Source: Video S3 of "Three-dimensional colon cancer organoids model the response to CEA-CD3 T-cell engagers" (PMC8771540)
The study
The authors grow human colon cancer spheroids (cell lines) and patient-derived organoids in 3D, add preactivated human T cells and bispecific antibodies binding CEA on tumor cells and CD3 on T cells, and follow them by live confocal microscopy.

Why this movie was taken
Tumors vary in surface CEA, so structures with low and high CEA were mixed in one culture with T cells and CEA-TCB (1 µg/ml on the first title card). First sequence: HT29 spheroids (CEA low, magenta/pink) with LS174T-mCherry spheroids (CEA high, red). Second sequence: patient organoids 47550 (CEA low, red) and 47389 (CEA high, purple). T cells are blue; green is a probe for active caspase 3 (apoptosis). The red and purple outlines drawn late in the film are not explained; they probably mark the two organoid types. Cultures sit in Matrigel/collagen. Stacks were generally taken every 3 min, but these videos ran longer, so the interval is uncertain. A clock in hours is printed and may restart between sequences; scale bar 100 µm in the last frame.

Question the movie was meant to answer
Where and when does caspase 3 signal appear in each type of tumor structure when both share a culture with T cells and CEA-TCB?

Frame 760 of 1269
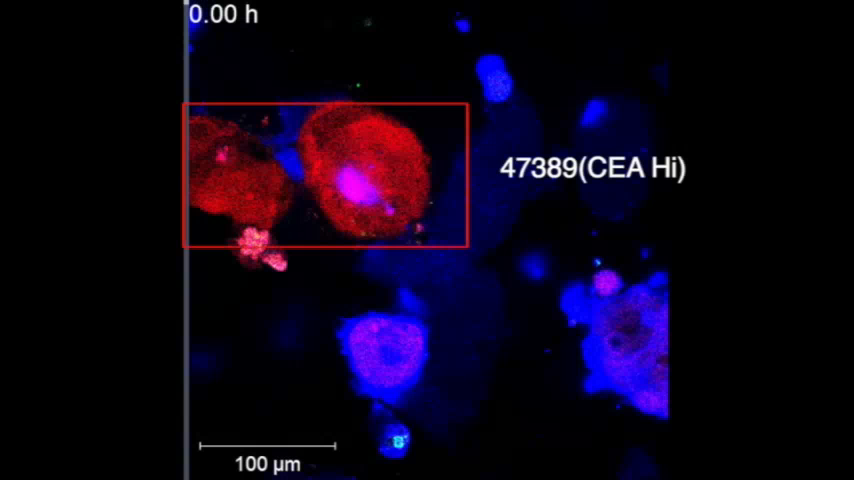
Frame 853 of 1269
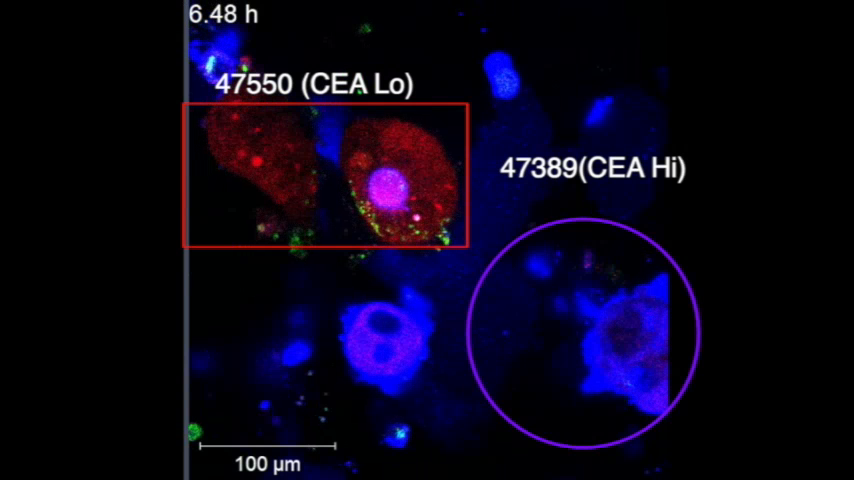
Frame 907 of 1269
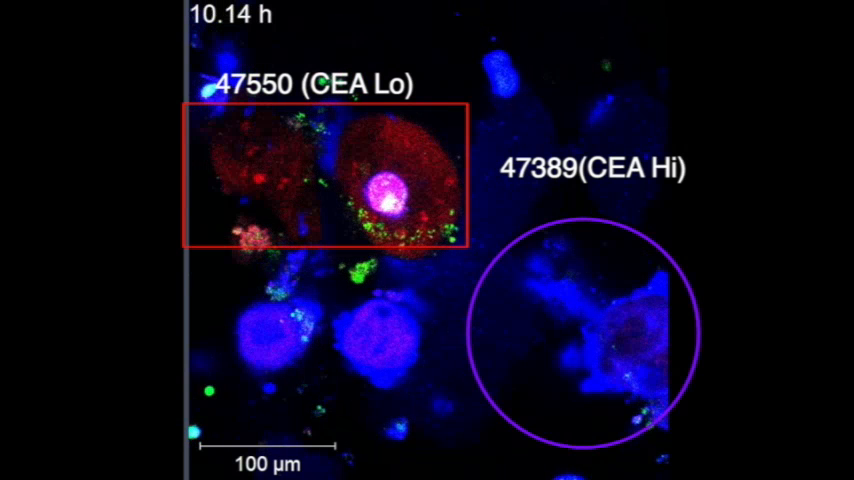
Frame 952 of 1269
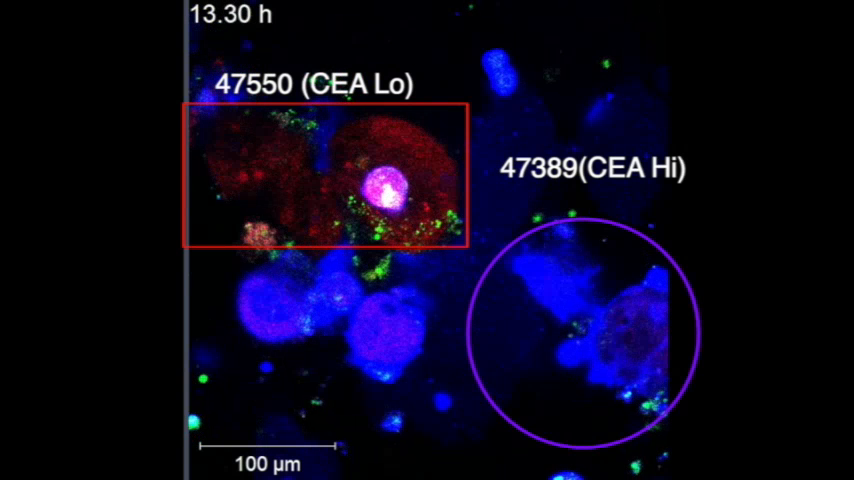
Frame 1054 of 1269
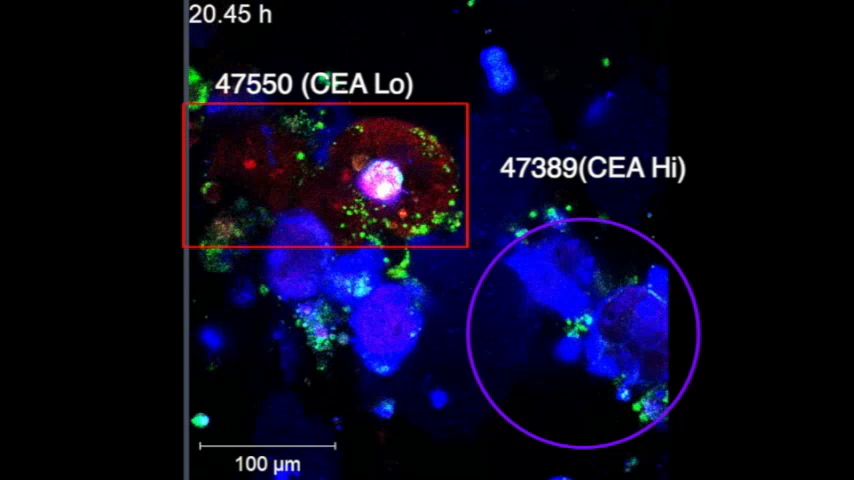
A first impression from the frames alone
The inner body carries the 47389-like dye combination, a T-cell-dye rim and a long-lived thin process. At 0 h the inner body is elongated, with a tail leading to a small satellite. It rounds by about 6 h, is rimmed by T-cell dye, and a thin T-cell-labelled spike projects from the same side in many sampled frames up to 29.8 h. Its dye mix resembles 47389 more than the surrounding 47550 tissue. It could be a CEA-high 47389 fragment enclosed in a CEA-low organoid and killed there while its host is spared, possibly with an attached T cell. The duller explanation is dead luminal material taking up every dye, supported by a similar mixed-dye body in a companion 53436 recording.

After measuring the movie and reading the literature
Dye-soaked core inside one tumor organoid
The bright body inside one tumor organoid is most likely dead material in its central cavity, since a like-coloured core also appears in a culture of another single patient's organoids, but its identity was not tested and an enclosed fragment of the second tumor is not ruled out.

Colon cancer organoids are often hollow, and dying cells can be shed inward. Is the bright body inside one CEA-low 47550 organoid such refuse, or a piece of the CEA-high 47389 tumor enclosed and killed there? The tests that would decide it (raw channels, z-stack, identity stains, 47550 without 47389 or T cells) cannot be run on this film, so what follows is a judgement on one body.

Seen: the body is about 34-36 µm wide, elongated at 0 h, rounder by about 6 h, later caspase-positive, and finally in pieces. A thin process recurs. The strongest blue ridge lies on the same side in 77% of 150 frames against 25% by chance, but only 45% between frames 850 and 980, and a first, coarser test missed it. Fig 3E shows arms on the body too.

The 'T-cell rim' is not established. The steep part of the edge matches that of a lone T cell, as a clipped blue channel would give, yet the outer tail is broader in 7 of 7 frames. The '47389-like' mix holds only for blue. In red the body is at 187-238, intact 47389 at 78 falling to 37, and host plus 47389 still falls short. One small purple body beside 47389 comes closer.

The most useful comparison is cultures lacking 47389. In Video S2, 1 of 6 panels, a 53436 organoid, has a like-coloured core from the start, and Fig 2H shows a white-magenta core in control 53436 at 26 h. So, in 53436, such a core needs no second patient's cells, and the control shows it needs no T-cell engager. For 47550 the evidence is thinner: Fig 2K control shows only small magenta bodies along the lumen, and its large 36 h core looks near-identical to the picture in Fig 2H, so I do not count it.

Against luminal debris as a full answer: a neighbouring dying body stays nearly blue-free, the inner body of the 47389 control in S2 looks red without blue, and T cells labelled with Deep Red were in every comparison. The source of the far-red signal is untested, and no entry was seen.

I give luminal dead material about 70%, an enclosed 47389 fragment 12%, trapped T cells or their pieces 12%. Dead cells inside organoid lumens are already known. One practical point, inferred and untested: a mass like this could be counted as 47550 caspase signal (Fig 3F) and read as bystander killing.

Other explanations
1. 47389 (CEA-high) fragment enclosed in 47550: about 12%. For: blue as bright as 47389; 47389 was in the dish; a small purple body beside 47389 has intermediate red; no large core of certain 47550-only origin was found. Against: red mismatch with intact 47389; a like core without 47389 in 53436; no entry seen, the body is there at 0 h.
2. Trapped T cell(s), whole or in pieces, supplying the far-red signal: about 12%. For: T cells carry Deep Red; thin process; slightly broad blue tail; T cells enter organoid epithelium in another system. Against: 34-36 µm is too large for one T cell, and no separate cell body is resolved.
3. Purely optical or display artefact: about 3%. Saturation explains much of the rim, but not the shape, the process, or the host's low blue (16-25).

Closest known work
Nearest opened: PMC9079111 (keyword passages), dead cells extruded into the lumen of intestinal organoids, with autofluorescence and a dead-cell dye used to read the lumen. Same: luminal dead mass that carries signal. Differs: mouse organoids, other dyes, no T cells or second patient. Left as new: only the magenta far-red component and the long-lived process, in one body, unexplained.
PMC8771540 (opened, source): pictures this body (Fig 3E) and like bodies (2H, 2K) without describing them in passages read.
PMC6463631 (opened, keyword): CEA-high and CEA-low cells within patient organoids and cibisatamab; no enclosed body in passages read.
PMC11087266 (opened, keyword): T cells enter organoid epithelium under T-cell bispecifics; no enclosed foreign fragment in passages read.
PMC8097322 (abstract only): airway organoids fused to a shared lumen. PMC10907354 (abstract only): entosis, at single-cell scale.

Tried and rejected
Broad angular mean for the process: negative (13% of frames), then replaced by a small-scale ridge test; the second test was designed after the first failed and after the spike had been seen in the pictures. Red/blue ratio as a fingerprint: blue clipped, so only red levels were compared. Blue rim as a T-cell coat: steep edge matches a lone T cell, outer tail does not, so left open. Green in the body as evidence about 47389: not usable, since pixels with green above 40 were excluded from the 47389 core. Searches on fusion, entosis and dye transfer gave no matching report.

